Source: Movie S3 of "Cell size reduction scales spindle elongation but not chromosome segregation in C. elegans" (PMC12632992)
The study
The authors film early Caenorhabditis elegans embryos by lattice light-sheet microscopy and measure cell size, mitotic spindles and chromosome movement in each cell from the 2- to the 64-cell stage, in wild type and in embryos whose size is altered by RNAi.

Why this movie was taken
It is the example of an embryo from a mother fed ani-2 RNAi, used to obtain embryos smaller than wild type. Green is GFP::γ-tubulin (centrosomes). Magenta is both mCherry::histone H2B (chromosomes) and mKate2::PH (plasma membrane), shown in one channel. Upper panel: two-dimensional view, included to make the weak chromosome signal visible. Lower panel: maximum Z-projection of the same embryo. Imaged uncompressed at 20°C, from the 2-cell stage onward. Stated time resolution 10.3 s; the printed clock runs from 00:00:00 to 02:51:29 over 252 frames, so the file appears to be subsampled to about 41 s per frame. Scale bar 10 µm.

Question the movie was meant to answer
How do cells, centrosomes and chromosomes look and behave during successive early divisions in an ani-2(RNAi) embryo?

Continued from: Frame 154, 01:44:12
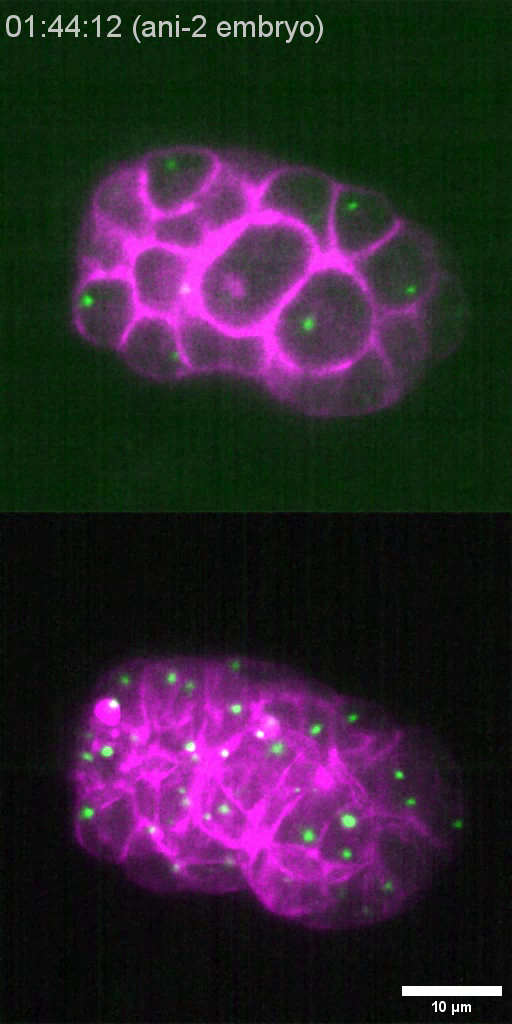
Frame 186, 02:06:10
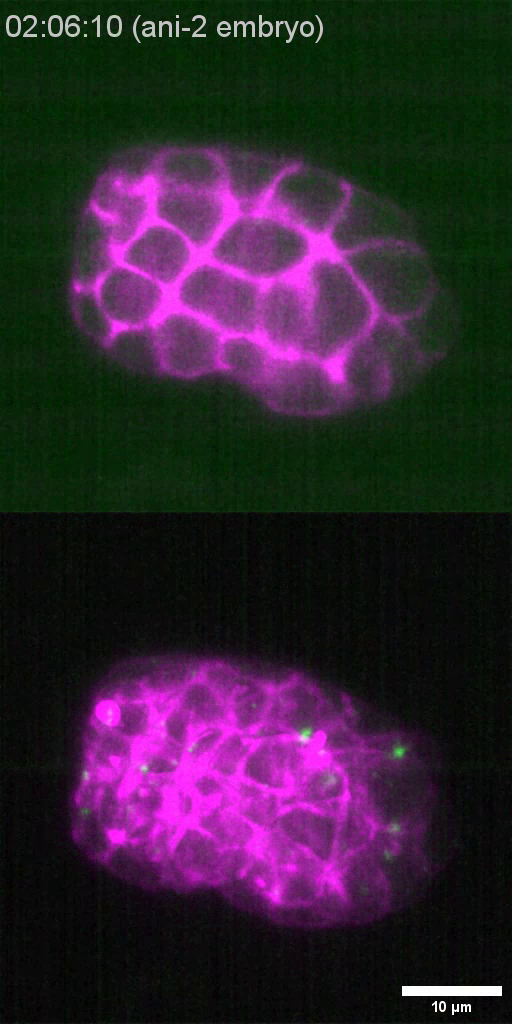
The internalised endoderm precursors divide, turning two E daughters into probably four gut-lineage cells. Ea goes first: it pinches into a dumbbell at 01:45:34, from both sides, and a smaller separate cell with diffuse histone remains by 01:46:15. Ep, still round with a compact chromatin patch at 01:47:38, follows: its poles part from about 3 to 6 µm in projection by 01:48:19, and it is subdivided by 01:51:45. The new cells lose their rounded mitotic outline and pack into angular shapes inside the embryo, consistent with cortical relaxation after cleavage.

Probable MS descendants divide in the same wave. One anterior to Ea shows compact chromatin at 01:51:45 that is diffuse by 01:55:11. Outer AB centrosomes have mostly faded by 01:51:45, while the larger central ones persist and dim around 01:58:37, so lineage timing still differs.

A posterior cell beneath Ep rounds up and divides too. Its bright centrosomes stay about 3 µm apart until 01:53:48, then part to nearly 7 µm by 01:57:55, when a membrane with a round opening, probably the contractile ring, crosses midway between them; two cells remain as γ-tubulin fades. It is probably D, since P4 divides much later in wild type.

By 02:02:44 most cells are in interphase; only a few posterior foci brighten again, perhaps in C descendants.

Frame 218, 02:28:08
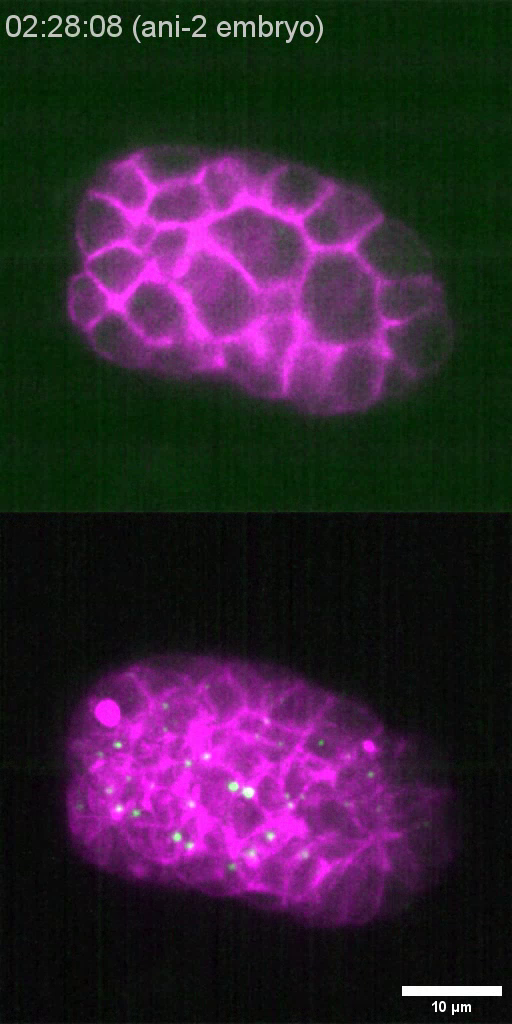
The AB lineage runs another mitotic wave, now visibly staggered, while the gut precursors stay in interphase. γ-tubulin foci brighten first toward the posterior, where C descendants may contribute, then across the anterior by 02:13:43. They are most numerous around 02:13–02:17, when anterior outer cells round up around patchy, condensed chromatin. By 02:20:35 new membranes subdivide this outer layer, and many foci then dim, consistent with mitotic exit.

Deeper anterior cells follow. One beside the gut precursors, possibly an MS descendant, is round at 02:20:35 with poles about 4.5–5 µm apart. At 02:24:42 it is a dumbbell with histone in each lobe, pinched from both sides as Ea was and unlike the one-sided furrows of the early AB cells, and by 02:28:08 its outline is gone.

The probable gut cells remain about twice as wide in section as many outer cells, with diffuse histone and no mitotic rounding, consistent with their prolonged cycle. Bright central foci at 02:28:08 show that some deeper cells still have mature centrosomes, but their lineage is unclear.

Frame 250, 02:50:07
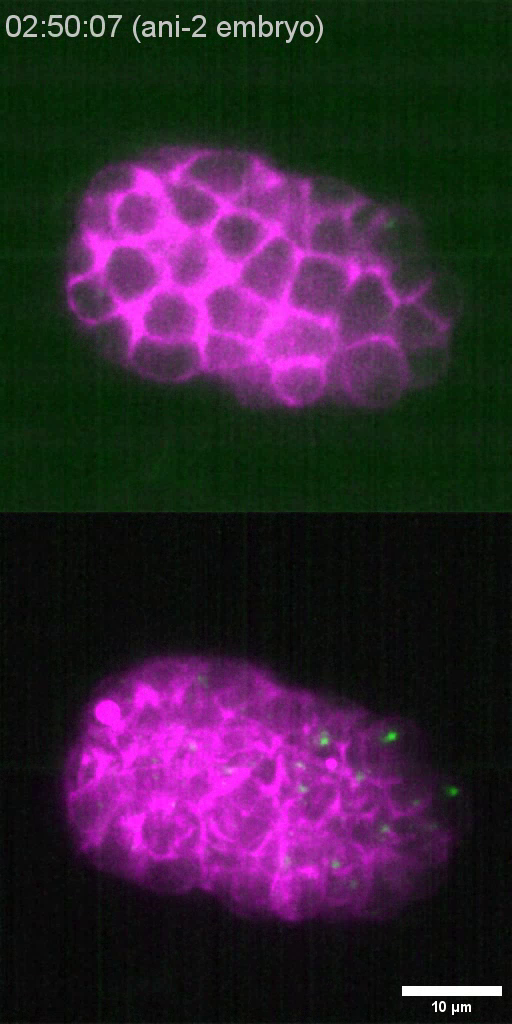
The gut precursors end their long interphase and divide, anterior first. By 02:31:34 γ-tubulin brightens in a large central cell, probably an Ea daughter. By 02:35:42 it is round, with poles about 4.5 µm apart, and by 02:37:04 its chromosomes part. At 02:39:08 the poles are about 8 µm apart, two histone masses lie inside them, and furrows pinch both sides. By 02:42:34 separate daughters lie there. E's poles were 7 µm apart before anaphase, so spindles probably shrink with cells along this lineage, although tilt may contribute. The equal furrow fits a cell surrounded by neighbours.

A probable Ep daughter follows: its centrosome brightens by 02:42:34 and it is round at 02:46:41. By 02:47:22 the cell has lengthened around two histone masses; it pinches into a dumbbell by 02:48:44, and two cells lie there by 02:49:26. Anaphase thus comes about 53 minutes after Ea's for the first cell and about 59 minutes after Ep's for the second, so the gap between the anterior and posterior gut cells has widened.

A cell beneath them parts its chromosomes by 02:35:00. From about 02:38 a small round cell, probably one of its daughters, bulges from the surface, then settles back. Anterior centrosomes have mostly faded, while late posterior foci suggest ongoing mitoses of uncertain lineage.

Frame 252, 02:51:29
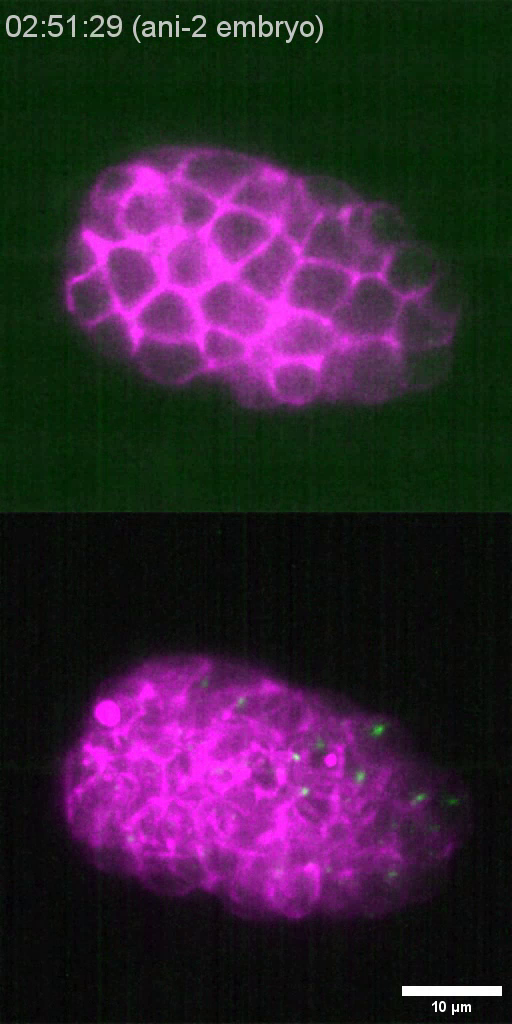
Cell-cycle timing remains staggered in this final interval: most cells stay in interphase while individual centrosomes in the central and posterior embryo grow or fade. Two central γ-tubulin foci brighten, mostly by 02:50:48, and lie about 3.3 µm apart in projection, compared with roughly 2.3 µm at 02:50:07. If they belong to one cell, this is consistent with centrosome maturation before mitosis; the projection does not establish their lineage. A nearby focus and another near the posterior tip dim, suggesting mitotic exit, while two others between them brighten, although brief changes could also reflect depth.

In section, most cells keep angular, tightly packed outlines and diffuse histone, with no clear new plate or furrow. A large posterior cell loses its domed upper boundary as the contact flattens, perhaps because its cortex relaxes or the cell shifts in depth. Eighty-two seconds is too short to show whether the newly bright centrosomes lead to division.

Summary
Successive cleavages split this roughly 40 µm egg into ever smaller cells without growth. Each cycle follows the same sequence: γ-tubulin accumulates on separating centrosomes, chromosomes condense, poles move apart, a furrow closes, and γ-tubulin falls as nuclei re-form.

AB divided before P1 (06:41–11:30), then ABa and ABp together, EMS and P2 in turn (23:10–34:09). The AB lineage divided in waves that began nearly synchronously, with furrows appearing around 06:41, 23:10, 43:05 and 01:07:48, so successive cycles lasted about 16, 20 and then 25 minutes. MS, E and P3 followed later, E about two minutes behind MS, showing that lineages ran on separate clocks.

The probable Ea and Ep cells moved inside between 01:22:13 and 01:44:12, as in wild-type gastrulation. They cleaved between 01:45:34 and 01:51:45, and their probable daughters divided 53–59 minutes later. By 02:51:29 the embryo is a tightly packed mass of small cells, mostly in interphase and visibly staggered. The force generators, presumably actomyosin and dynein, were not labelled.

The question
The movie answers this partly. Cells shrink from about 22 µm across in AB (00:00:00) to about 5–7 µm in many final sections (02:51:29). Centrosomes cycle between bright mitotic foci and tiny interphase foci, and the bright foci look smaller later (compare 00:25:55 with 01:44:12).

Spindles probably shorten too. Late pole spacing was about 15 µm in AB (06:00), 13 µm in ABa (25:55), 12 µm in the lower ABa daughter, 11 µm in an ABp descendant (01:08:29) and 8 µm in a probable Ea daughter (02:39:08).

Chromosome behaviour is clear only in selected cells, such as plates at 21:06 and 41:01 and separation at 23:10 and 01:07:07. Tilt, weak histone, shared labelling and subsampling limit rates and lineage assignments. The companion wild-type movie gives a reference (49 µm long), but one embryo of each kind cannot separate size from embryo-to-embryo variation.

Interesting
1. Many early furrows are one-sided, often advancing from the exposed surface, although MS pinched deepest at a cell contact and EMS furrowed from both sides. Enclosed cells at 01:45:34, 02:24:42 and 02:39:08 pinched from both sides. AB and ABa also furrow one-sidedly in the companion wild-type embryo, so small size is not needed for it. In the zygote, anillin mediates one-sided furrowing (PMC12013513); here neighbours may also bias ring closure. I am moderately sure of the pattern, but not the cause. Testing needs three-dimensional ring imaging in isolated and recombined cells.

2. A probable polar body entered the ABp lineage and became a smooth sphere, as it does in the companion wild-type embryo; AB-lineage cells normally engulf the second polar body (PMC11581207). It stays about 2.2 µm wide from 25:55 to around 01:32, then measures about 1.3 µm from 01:57:55, and remains inside at 02:51:29. If it is the same body throughout, it is probably undergoing phagosomal digestion. Internalisation is likely; continuity through the crowded stretch before 01:51:45 is less certain. Continuous tracking with lysosomal markers and engulfment mutants would test this.

3. The order AB, then MS, then E, and E internalisation before division both persist in this small egg, but timing may not. Against the companion wild-type embryo, the first two intervals between AB-lineage furrows match within about a minute, whereas the third lasts about 25 minutes rather than 21 and Ea cleaves about 8 minutes later. Longer cycles in smaller cells would fit the relation between cell volume and cycle length found in wild type (PMC4309120). I am fairly confident of the order, less so of the slowing, which rests on one embryo of each kind. Several lineage-traced wild-type, small and large embryos should be compared at matched temperature.

